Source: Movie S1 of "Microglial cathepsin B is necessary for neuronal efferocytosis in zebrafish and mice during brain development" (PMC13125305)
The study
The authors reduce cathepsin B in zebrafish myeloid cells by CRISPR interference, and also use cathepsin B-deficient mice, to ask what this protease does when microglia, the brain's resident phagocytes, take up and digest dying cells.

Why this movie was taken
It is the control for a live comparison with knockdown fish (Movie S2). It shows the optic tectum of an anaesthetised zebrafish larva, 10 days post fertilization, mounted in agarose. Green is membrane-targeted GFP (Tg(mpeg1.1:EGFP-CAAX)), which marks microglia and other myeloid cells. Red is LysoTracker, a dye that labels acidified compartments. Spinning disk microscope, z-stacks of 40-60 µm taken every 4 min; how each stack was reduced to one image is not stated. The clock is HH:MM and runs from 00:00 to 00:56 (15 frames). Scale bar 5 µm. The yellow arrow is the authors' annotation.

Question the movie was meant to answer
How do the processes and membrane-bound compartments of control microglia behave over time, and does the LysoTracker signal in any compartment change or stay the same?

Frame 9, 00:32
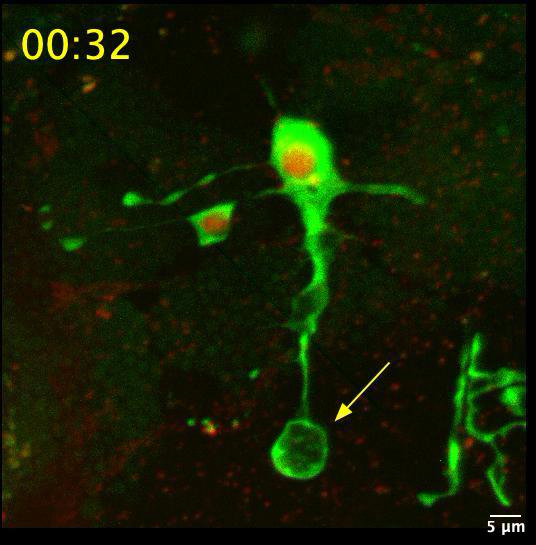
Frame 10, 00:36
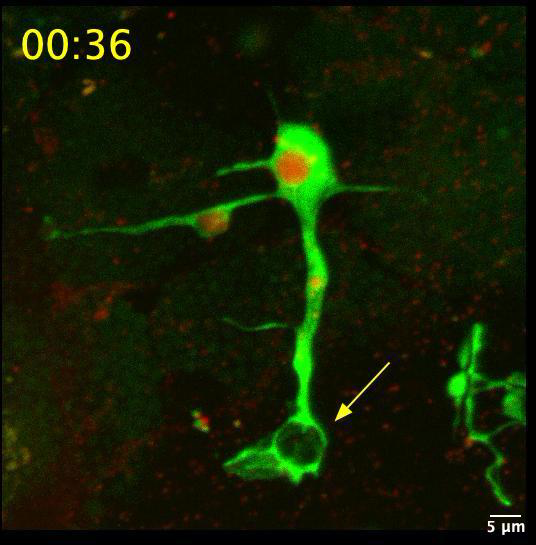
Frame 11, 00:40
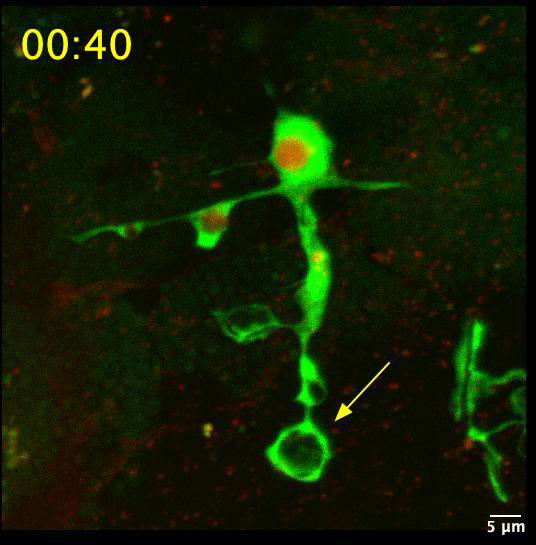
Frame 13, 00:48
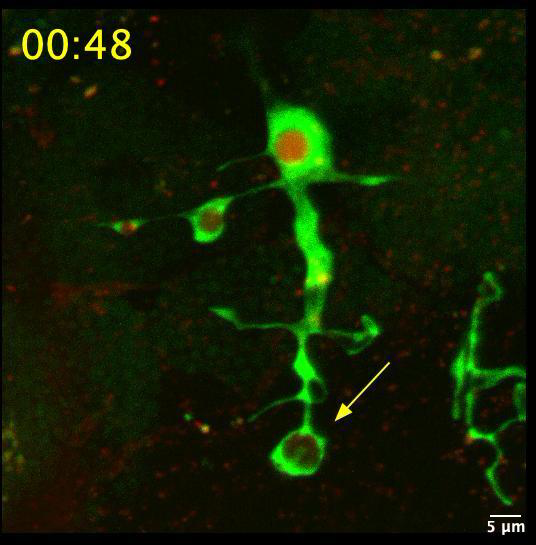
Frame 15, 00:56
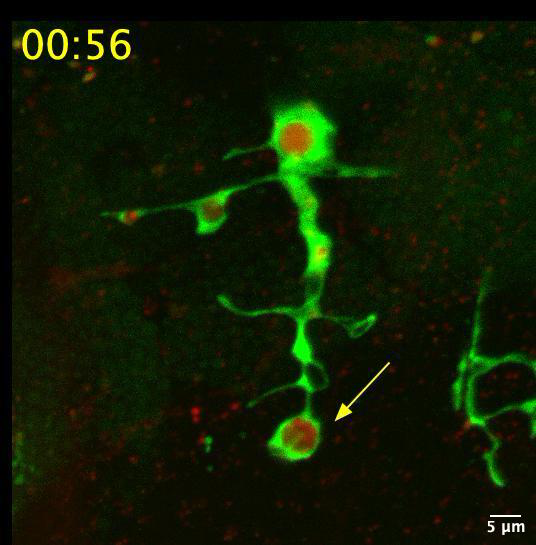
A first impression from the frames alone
The phagosome compacts before it becomes detectably acidic. Frames: the lumen falls from about 6.3 to 5.3 µm by 00:44, while still LysoTracker-negative, then stays near 5 µm as the signal rises. If it is roughly spherical, that is a loss of around 40% of lumen volume before visible acidification. Inference: fluid export or membrane retrieval may come first and concentrate the contents, making acidification easier. Shrinkage would then not be a simple readout of proteolysis, which matters for a protease study. Rotation of a non-spherical vesicle is an alternative.

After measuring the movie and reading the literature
Microglial phagosome starts shrinking before acid dye appears
In one of one measurable event, a newly formed microglial compartment lost about an eighth of its diameter one four-minute frame before an acid-sensing dye became visible inside it, and went on shrinking as the dye came up; the cause, and whether the compartment had sealed, cannot be read from the movie.

The tests that would decide this, 3D volume, a sealing marker and a calibrated pH sensor, cannot be run on the movie. What follows rests on one compartment (1 of 1 measurable event, 1 of 2 movies).

A control microglia sends a process down the tectum and forms a round compartment that is LysoTracker-positive from 00:48. The first reader claimed that it compacts before acid is detectable, then holds its size.

The first half stands. The lumen is about 7.0 µm for three frames and 6.1 µm at 00:44; rim ridge and outer edge fall with it. Width falls in 8 of 8 in-plane directions, so a simple in-plane or one-axis turn does not explain it, although depth is unknown. A ring on the same stalk changes by about 2% in that step and grows later. At 00:44 lumen red is within background; at 00:48 it is far above.

The second half does not stand. The compartment shrinks on to 5.35 µm at 00:52 while the dye climbs. The early sphere-equivalent loss is about one third; 5.3 µm and a plateau come only from a contour that cuts into a smeared rim.

Why it shrinks is untested. The dye rise extrapolates to about 00:44-00:45, so the lead is at most about one sampling interval and may be near zero. Late closure of a ruffling cup, loss of trapped fluid and acid-coupled shrinkage all fit. The compartment still carries ruffles and a lamella at 00:32-00:36, yet its size is flat until 00:40, which does not favour slow closure. In macropinosomes shrinkage needs luminal acidity, against a strict "shrink first" order. The caution that shrinkage is not a plain readout of proteolysis is reasonable as inference.

Repeats are lacking. A second small compartment is already faintly red when first resolved, and Movie S2 has no newly acidifying phagosome; one never-red vacuole there holds its size.

The paper shows this compartment in Fig. 3d. By eye its panels match 00:24, 00:28, 00:40 and 00:48, skipping the small-but-dark frame. Text, Fig. 3e and Fig. S3 give no size series among what I read. Vacuole and phagosome shrinkage is well known; nearest is PMC9203271. This order in a microglial phagosome was not found in ten searches, which does not prove absence.

One event, one projection, one frame of lead: a reason to reopen the z-stacks, not a finding about mechanism.

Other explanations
1. Sealed phagosome shrinks by fluid export or membrane retrieval before acidification (the reader's reading), about 13%. For: order of visible events. Against: sealing not shown; mild acidity not excluded; later shrinkage is concurrent with dye; macropinosome shrinkage needs luminal acidity.
2. Acid-coupled shrinkage starting together, dye lagging, about 15%. For: dye onset extrapolates to about frame 12; shrinkage continues; NH4Cl abolishes macropinosome shrinkage. Against: frame 12 lumen is at background.
3. Rotation, tilt or projection, about 12%. For: smeared rim in frame 12; stack reduction unstated. Against: 8 of 8 directions shorten and shorten again by frame 14, with no recovery.
4. Threshold or display artefact, below 5%. Against: four contour definitions agree in sign; neighbouring ring does not follow.
5. Proteolysis as cause of the early step, below 5% (inference): it precedes detectable acid.

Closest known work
Nearest, opened: PMC9203271, macrophage macropinosome shrinkage by Na+ and Cl- exit through a proton-gated channel; NH4Cl abolishes and bafilomycin partly inhibits it. Same: vacuole shrinks early in maturation. Differs: fluid-filled macropinosomes in culture, and shrinkage depends on acidity.
PMC8769646 (opened): C. elegans corpse phagosomes; shrinkage to half diameter used as the degradation measure, acidification index falling over 51 min. Differs: no early pre-acid step in the passages read.
PMC9630563 (opened): review of osmotic macropinosome resolution.
PMC9184625 (opened): argues that efferosomes hold modest residual volume beyond the cargo; no shrinkage series in the passages read.
PMC3485219 (opened): LysoTracker timing, no size series in the passages read. PMC9674339 (opened): zebrafish microglial vesicle diameters, no shrinkage or LysoTracker match. PMC13250125 (opened): no match. PMC7984381 (opened): guide; only cites osmotic shrinkage of phagosomes.
Slc37a2 compaction is known here only through the source paper's citation.
Left as new: the visible order, shrinkage then dye, in one microglial compartment in vivo.

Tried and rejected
Half-maximum contour and fixed thresholds: unstable on an uneven rim; replaced by a closed smooth gradient path. Soma and left red half-maximum diameters as controls: saturation, fading and a left window that lost its target. Red width of the arrowed lumen at frame 13: dye fills the upper lumen first. Movie S2 frame 11 fit: followed a septum. Far-left compartment as a second event: already faintly red, about 2 µm, half-maximum red width (2.03, 1.67, 1.50, 1.39 µm) tracks a bright spot and not the lumen; frames 9, 10 and 15 of that search picked unrelated spots and are ignored. My first draft said that no second event existed; corrected.

